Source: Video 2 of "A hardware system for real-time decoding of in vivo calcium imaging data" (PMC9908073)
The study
The authors build a device that processes calcium images from head-mounted miniature microscopes (miniscopes) on freely behaving rats as the frames arrive. They image neurons in hippocampal CA1 (GCaMP7s) or orbitofrontal cortex (GCaMP6f) through implanted lenses.

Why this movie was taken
It is a screen recording of the control software during contour-based trace extraction. Left window: sensor image after motion correction and background subtraction; brighter means more calcium indicator fluorescence. Coloured outlines are pixel masks, drawn around neurons identified beforehand. Right window: scrolling traces from 63 selected outlined regions, each the summed fluorescence inside its outline, scaled to its own minimum and maximum, so heights cannot be compared between traces. Top right: text terminal with frame counters (fpga_cnt, host_cnt). Bottom right: circuit boards. The text cites this movie with the CA1 recordings, but the caption does not name the region, rat or task. Miniscopes ran at about 20 frames per second; playback speed and scale are not given.

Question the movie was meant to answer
What do the processed image and the traces from the outlined regions look like as frames arrive, and how do they change over time?

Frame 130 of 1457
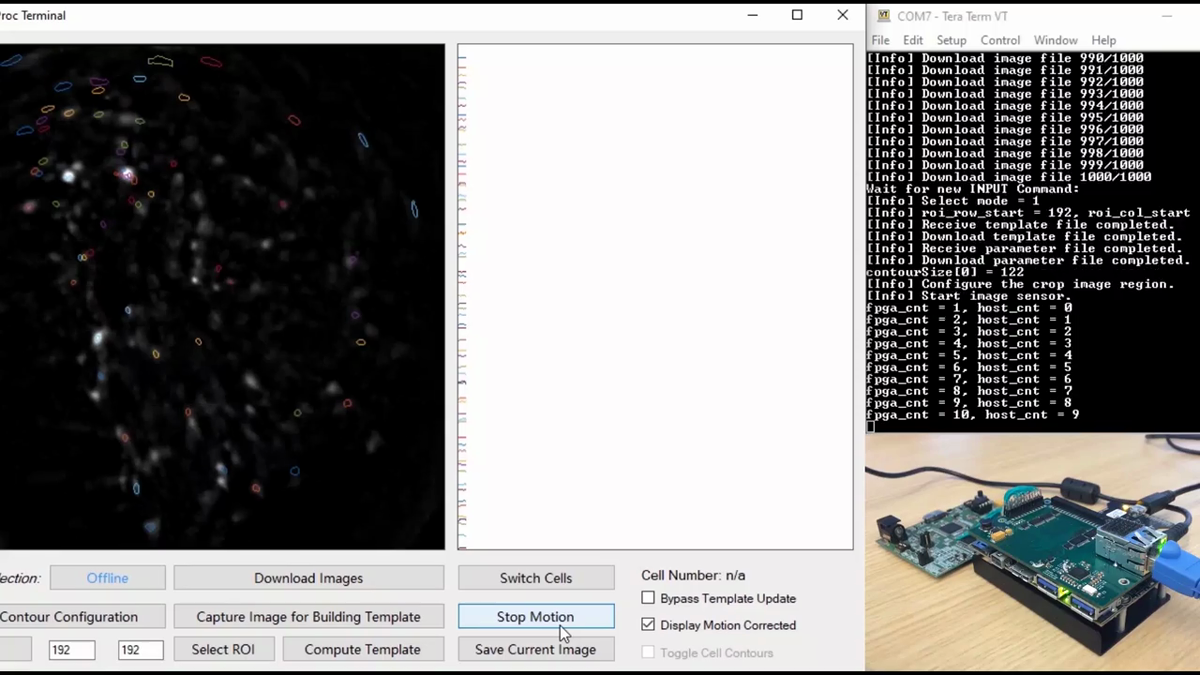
The system is a population of neurons in a rat's brain, probably CA1 pyramidal cells, since the text cites this movie with the CA1 recordings. Each spike opens voltage-gated calcium channels; the calcium binds GCaMP, which brightens. The indicator fades over hundreds of milliseconds or more, so a burst should outlast it and span several frames at about 20 per second. In other work, CA1 pyramidal cells fire sparsely, many only at particular places, so most should be dim at any instant. The experiment asks whether each outlined neuron's calcium can be followed as frames arrive.

At this moment a minority of cells carry strong calcium signal: two neighbouring compact spots, probably somata, outshine the rest, while many outlined regions are nearly dark. Fainter spots and streaks, some outside any outline, may be other cells, processes or residual neuropil signal left by background subtraction. One image cannot separate active cells from those rich in indicator.

Only ten frames have been counted, about half a second of neural time, so the traces are stubs that show no rise or decay yet. The "Offline" setting and the 1000 downloaded images suggest stored activity is being replayed, so the rat is probably not being recorded live.

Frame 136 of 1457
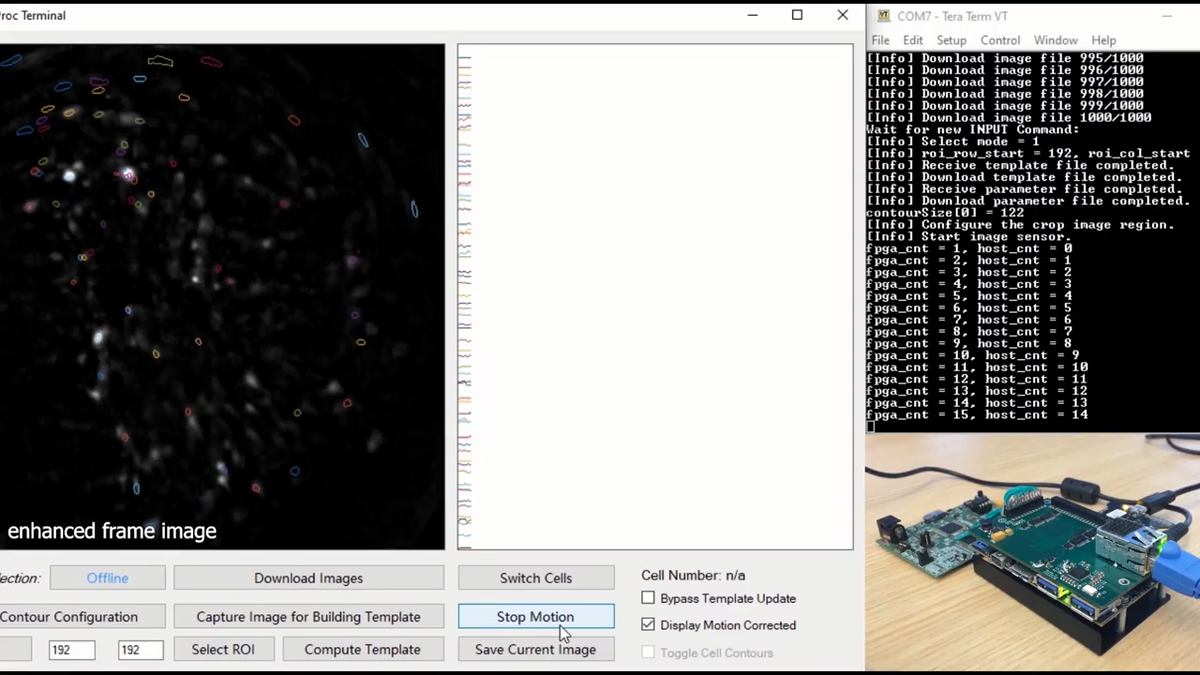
The neurons show no clear new calcium event over this interval. The counter advances from 10 to 15, about a quarter of a second of neural time at 20 frames per second, and the same two compact cells stay the brightest while most outlined regions remain dim. A few fainter spots differ slightly in brightness, but no more than I would trust as activity over so few images.

This persistence fits GCaMP's slow kinetics: calcium from a burst that ended earlier could still hold the indicator bright across five frames. Continued firing, or a high resting signal in indicator-rich cells, would look the same. A later fall in the two bright cells would favour a transient, while an unchanging glow would favour high baseline.

The traces are slightly longer but still too short to show a rise and decay. Their small wiggles could be noise, since each trace is stretched to its own range.

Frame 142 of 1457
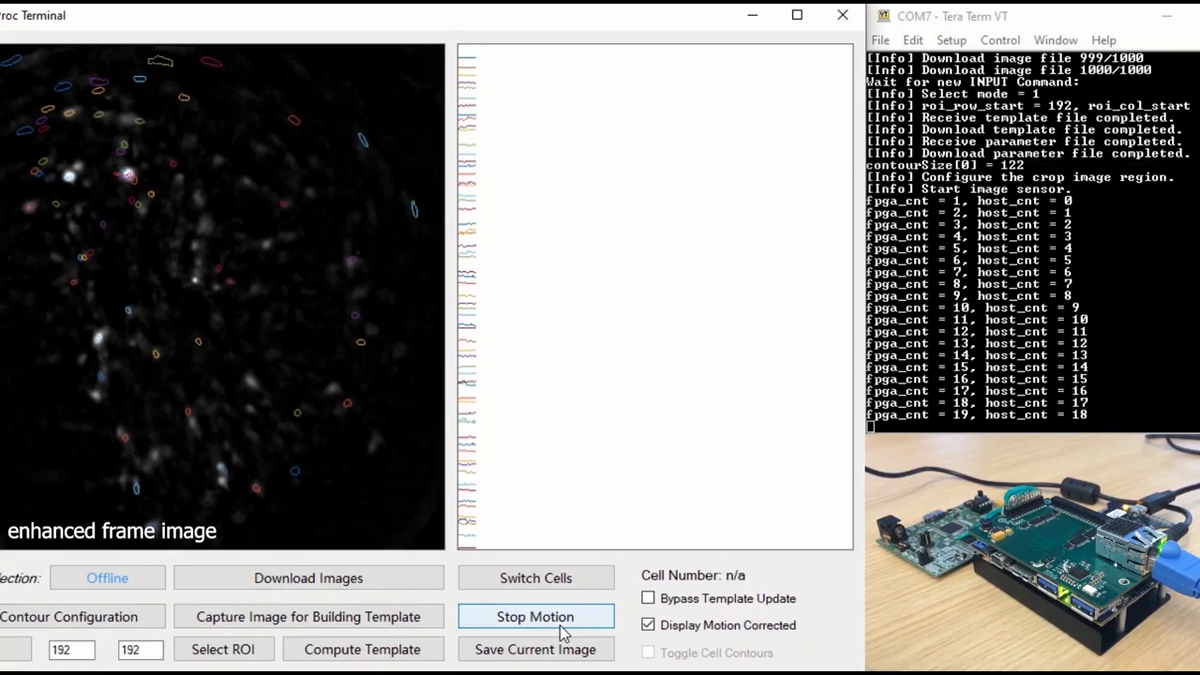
The neurons again show no calcium event I would trust. The counter moves from 15 to 19, about 0.2 seconds of neural time at 20 frames per second. The two brightest cells hold their signal, as does a third, slightly weaker cell farther along the field, and most outlined regions stay dim. Fainter spots flicker too little to count as firing.

The two brightest cells have now stayed bright for nine counted frames since the first note, nearly half a second. If this is CA1 with GCaMP7s, that is still compatible with a burst that has already ended, because in other work this indicator takes a second or more to fade. With the faster GCaMP6f, a visible decline would be more likely by now, so steady brightness would point to continued firing or a high baseline. The traces cover less than a second, too short to decide.

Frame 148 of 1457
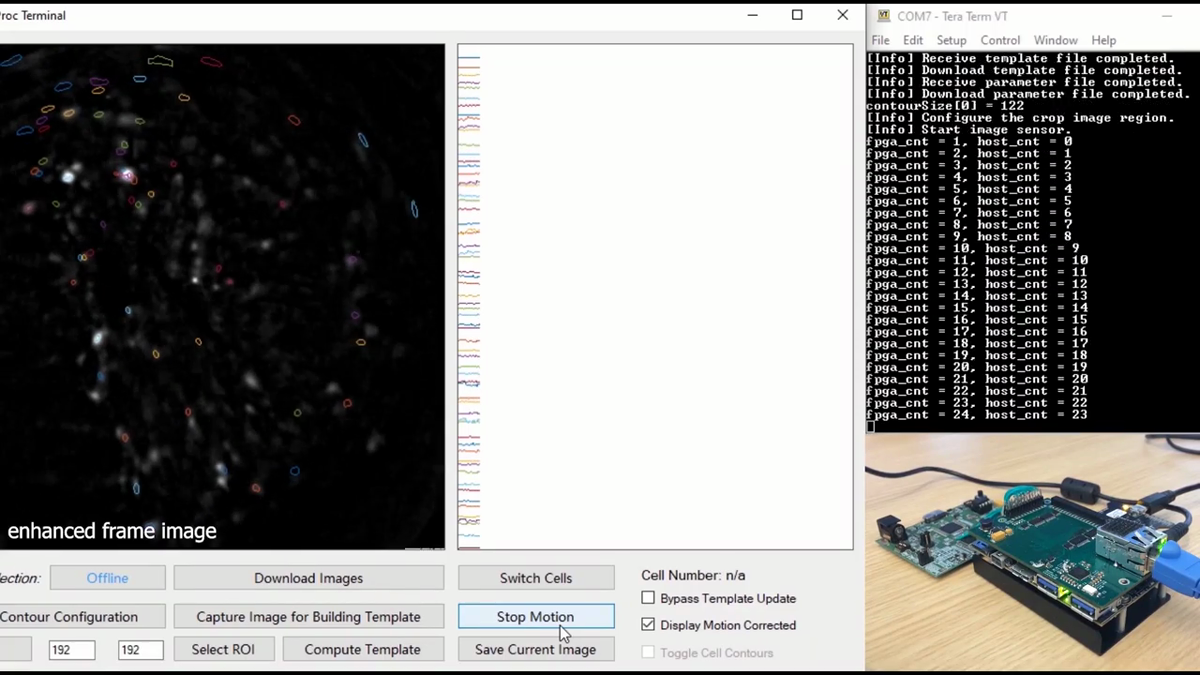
The neurons still show no distinct calcium event: over five more counted frames (19 to 24, about a quarter of a second at 20 frames per second), the same two cells and the weaker third hold their signal, and most outlined regions stay dim. No dim cell brightens and stays bright, as a new burst would make it do.

The bright cells have now held for 14 counted frames, about 0.7 seconds. That makes a single brief burst reported by GCaMP6f less likely, but slow GCaMP7s decay, continued firing or a high resting signal all remain possible.

The traces can settle this for some of these cells but not all. One of the brightest pair and the third cell carry outlines, so their calcium is among the plotted signals; the other member of the pair has no outline and may not be plotted. The traces show only small wiggles so far, not a resolved rise and decay.

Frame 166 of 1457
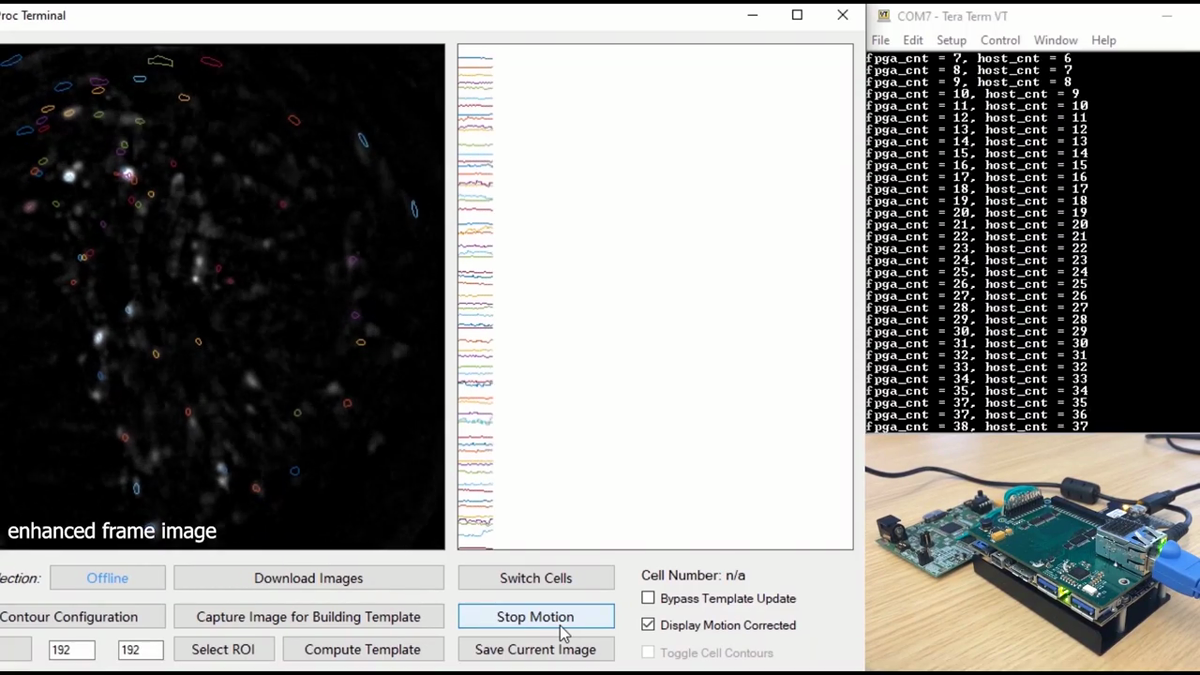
The first calcium rises of the recording appear. Over 14 more counted frames (24 to 38, about 0.7 seconds at 20 frames per second), an outlined cell close to the third bright cell brightens by nearly half within about half a second and stays bright. A trace near the bottom of the stack bends upward at the same time, and its outline matches this cell. A second outlined cell, on the opposite side of the bright pair, rises more weakly. A burst that opens calcium channels in each cell, with GCaMP then holding the calcium, would do this; noise should not persist in both image and trace.

The same two cells remain the brightest and are steady. The third has slipped by about 7% since the start, a slow, smooth fall that looks like calcium clearing rather than flicker.

The bright pair has now lasted 28 counted frames, about 1.4 seconds. In other work, GCaMP7s loses roughly half its signal over one to two seconds after a short burst, so one burst that ended before the first note should be starting to look dimmer even with this slow indicator. Repeated firing or a high resting signal is therefore becoming more likely.

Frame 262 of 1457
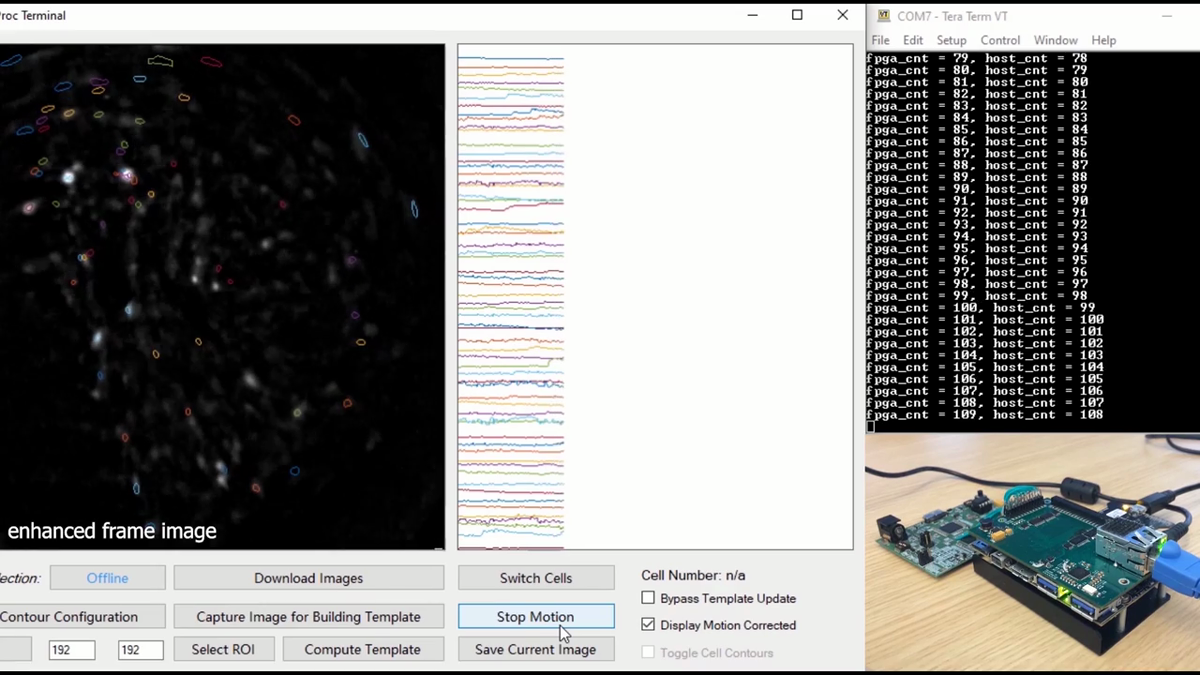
Several more outlined neurons begin calcium rises. Over 71 counted frames (38 to 109, about 3.5 seconds at 20 per second), a few traces step upward and stay raised, while most remain nearly flat. The steps start at different times, one only in the last second. Separate bursts in individual neurons would do this, whereas shared movement or a change in illumination should shift many traces together. Sparse, staggered firing fits CA1, but does not identify the region.

In the image, an outlined cell at the field's edge near the bright pair brightens by about two thirds in two steps roughly 1.5 seconds apart. A trace in the upper half follows the same course, so this cell and trace are a pair. Two bursts, the second arriving before calcium from the first had cleared, would explain it. A small central spot without an outline also flares early in the interval. The third bright cell is now clearly weaker, as expected if its calcium is falling and GCaMP is releasing it. The bright pair persists after about five seconds, so a single earlier burst is unlikely even with GCaMP7s; repeated firing or high resting signal fits better.

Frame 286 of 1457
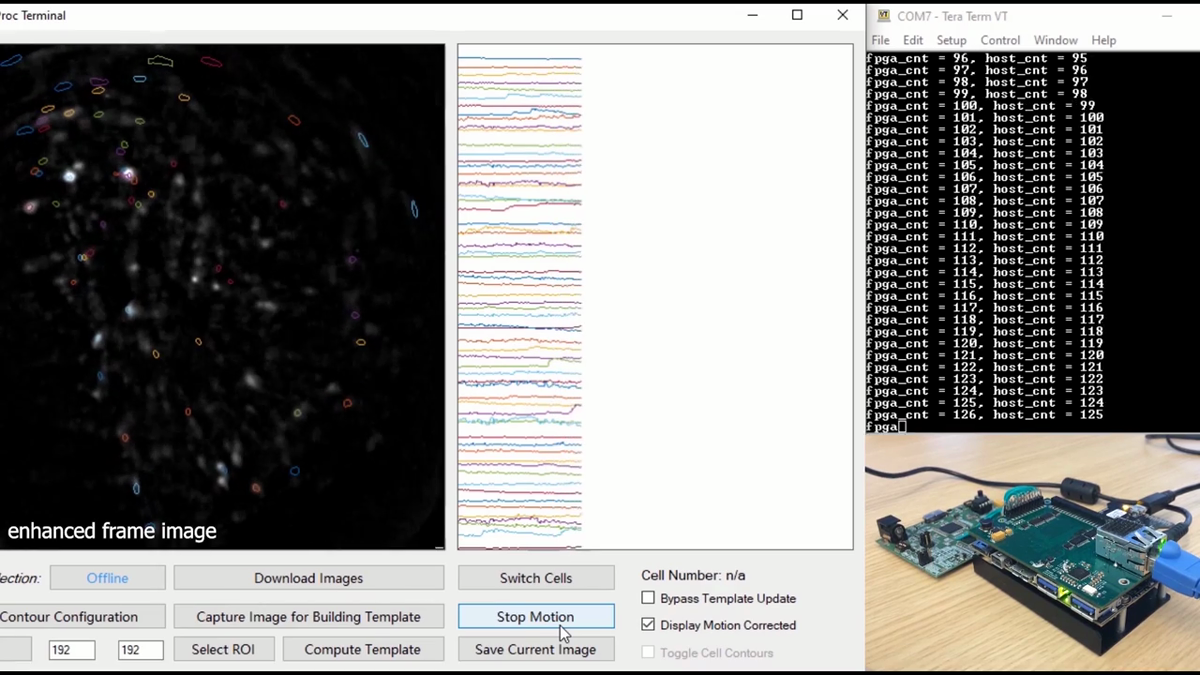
At least one more outlined neuron begins a calcium rise. Over 17 counted frames (109 to 126, about 0.85 seconds at 20 per second), a trace in the lower part of the stack that had been nearly flat turns upward and climbs in about a quarter of a second, while its neighbours stay level. The matching outlined cell, near the field's margin beyond the bright pair, more than doubles in brightness at the same moment. A new burst, opening calcium channels in that cell alone, would do this.

The cell beside the third bright one adds a second rise on top of its first, as another burst would. The neuron whose trace stepped up just before the last note remains raised, which fits slow indicator decay or further spikes but is unlike a single-frame noise spike. Most traces stay flat, so activity still looks sparse and staggered.

The bright pair and the cell near them at the field's edge keep most of their signal, now nearly six seconds for the pair, which still favours repeated firing or high resting signal.

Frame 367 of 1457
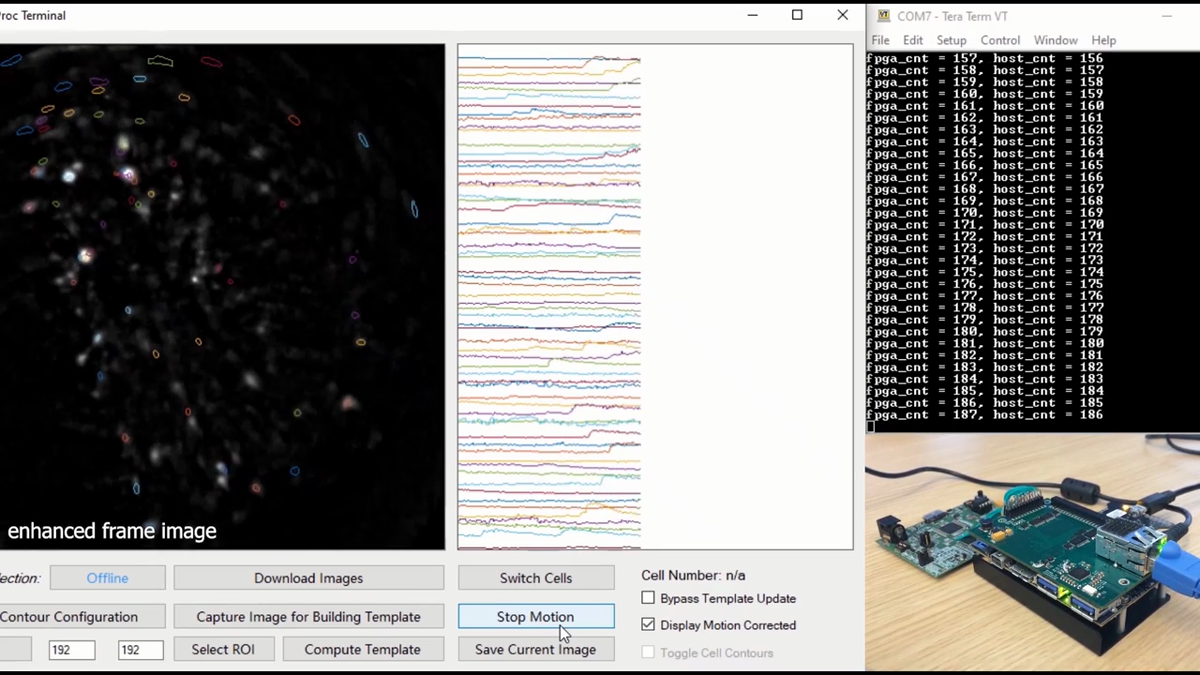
Many neurons now enter calcium rises almost together. Over 61 counted frames (126 to 187, about 3 seconds at 20 per second), about ten outlined cells scattered over the field brighten, nearly all starting within about 1.5 seconds. Three lead, one of them a strong cell across the field from the bright pair; several more follow about a second later, including two beside the pair. Shared input could recruit them together, for example when the rat starts to run or reaches a place. The diffuse background brightens by several per cent at the same time and a few patches darken, so neuropil and slight movement probably add to the synchrony. The steady bright pair and the unequal courses argue against a global illumination change.

The outlined cell below the bright pair becomes one of the brightest in the field in two steps, the second about a second after the first, as two bursts would produce. Three outlines overlap it and three upper traces rise with it, so these are not three independent neurons. Most other traces stay flat. The neuron that turned upward in the last note has lost about half its rise, and the edge cell fades, as calcium clears. The bright pair persists at nearly nine seconds.

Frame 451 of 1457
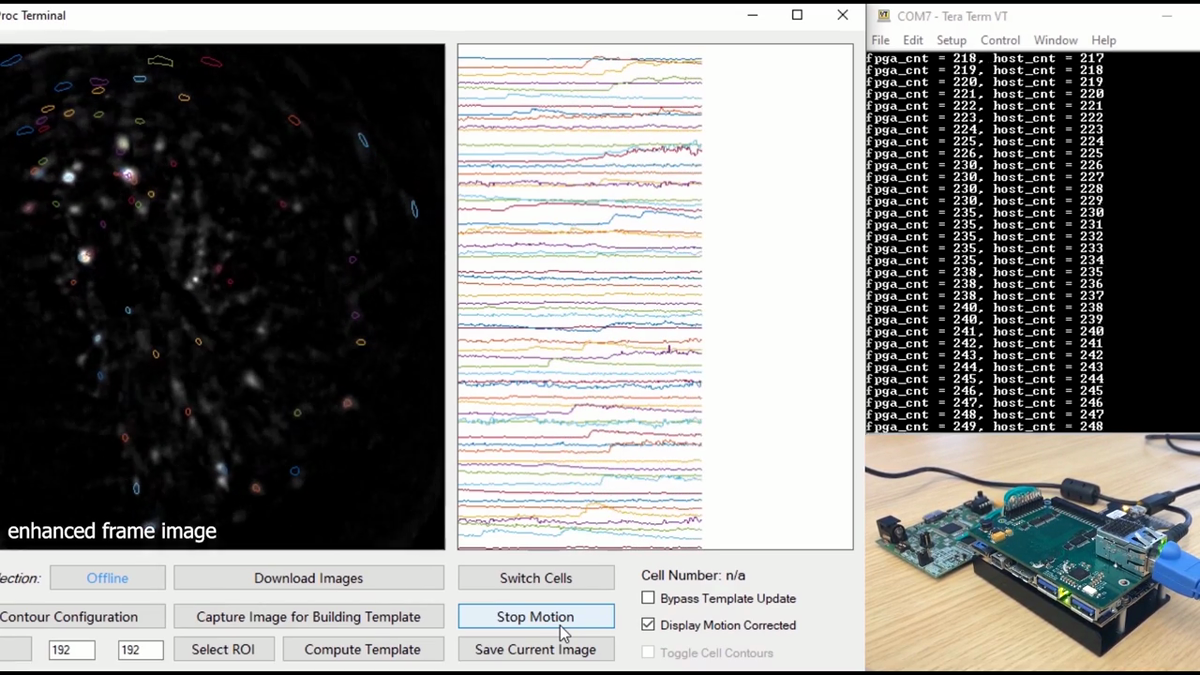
The population has shifted mainly from recruiting neurons to sustaining calcium in those already active. Over 62 counted frames (187 to 249, about 3 seconds at 20 per second), the cell that lit up below the bright pair stays on a plateau. Continued spiking would explain this more easily than one brief burst, even with slow GCaMP7s. Several raised traces also persist, and two in the upper half keep climbing in small increments. Their outlines lie against this same cell, so they probably report its continued firing or its processes rather than separate neurons.

Other cells decline: the outlined cell at the far side of the field loses more than a third of its rise, and a few lower spots dim, as calcium is probably pumped out and leaves GCaMP. Late in the interval a patch lights up beside a small central spot that has itself been bright from the start. It could be a neighbouring cell, but nearby streaks strengthen too, so a slight movement or focus shift is at least as likely.

One mid-stack trace jumps and returns within a frame or so, too fast for GCaMP decay, so it is probably a motion or processing artefact. The bright pair persists at about twelve seconds.

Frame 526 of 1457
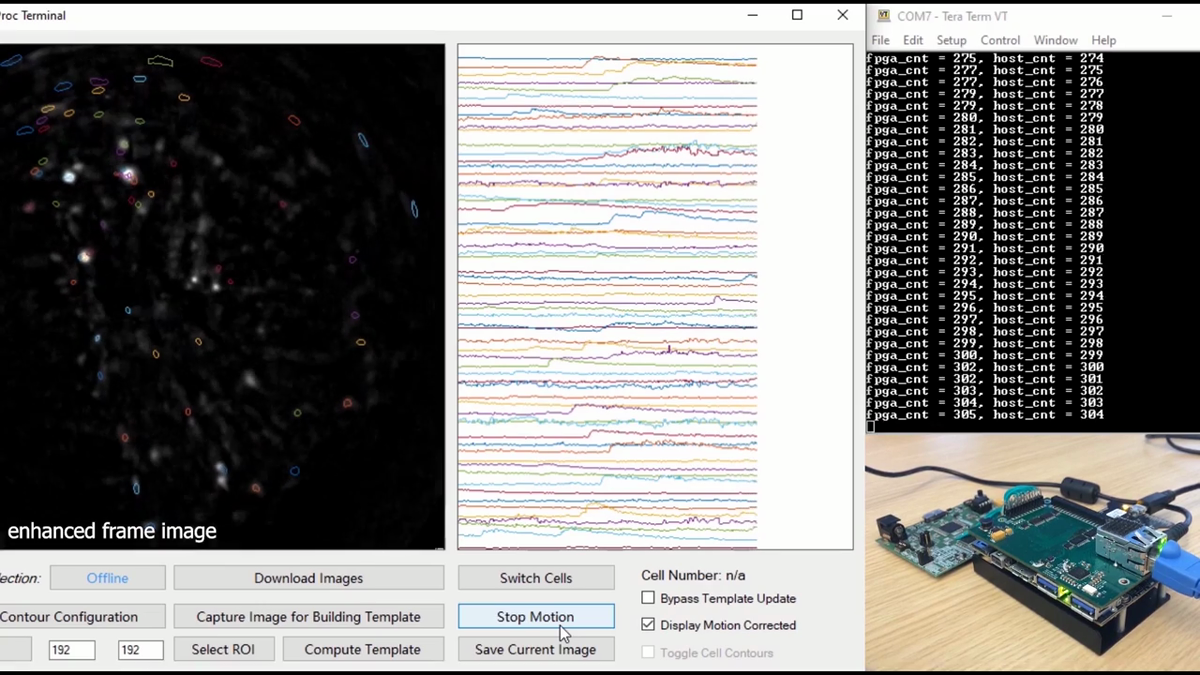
Calcium is now falling in several neurons while a few others begin new events. Over 56 counted frames (249 to 305, about 2.8 seconds at 20 per second), a mid-stack trace steps up quickly, then loses about half its rise in under two seconds. Its outlined cell, just below the bright pair, flashes in step. That is the clearest single transient so far: fast calcium entry, then slower clearance and GCaMP unbinding.

Three other events begin near the end: a mid-stack trace from a cell at the field's margin climbs, a near-top trace steps up with its own outlined cell, and an unoutlined central spot that had flared and faded earlier lights up again. They start within about half a second of each other, but in separate places. The upper-half traces that had been climbing peak and turn down, as expected if spiking slows and calcium is pumped out.

The edge cell and several lower spots dim. The bright pair holds at nearly fifteen seconds, and the cell below it also stays bright, so ongoing firing there, and ongoing firing or a high resting signal in the pair, remain likeliest.

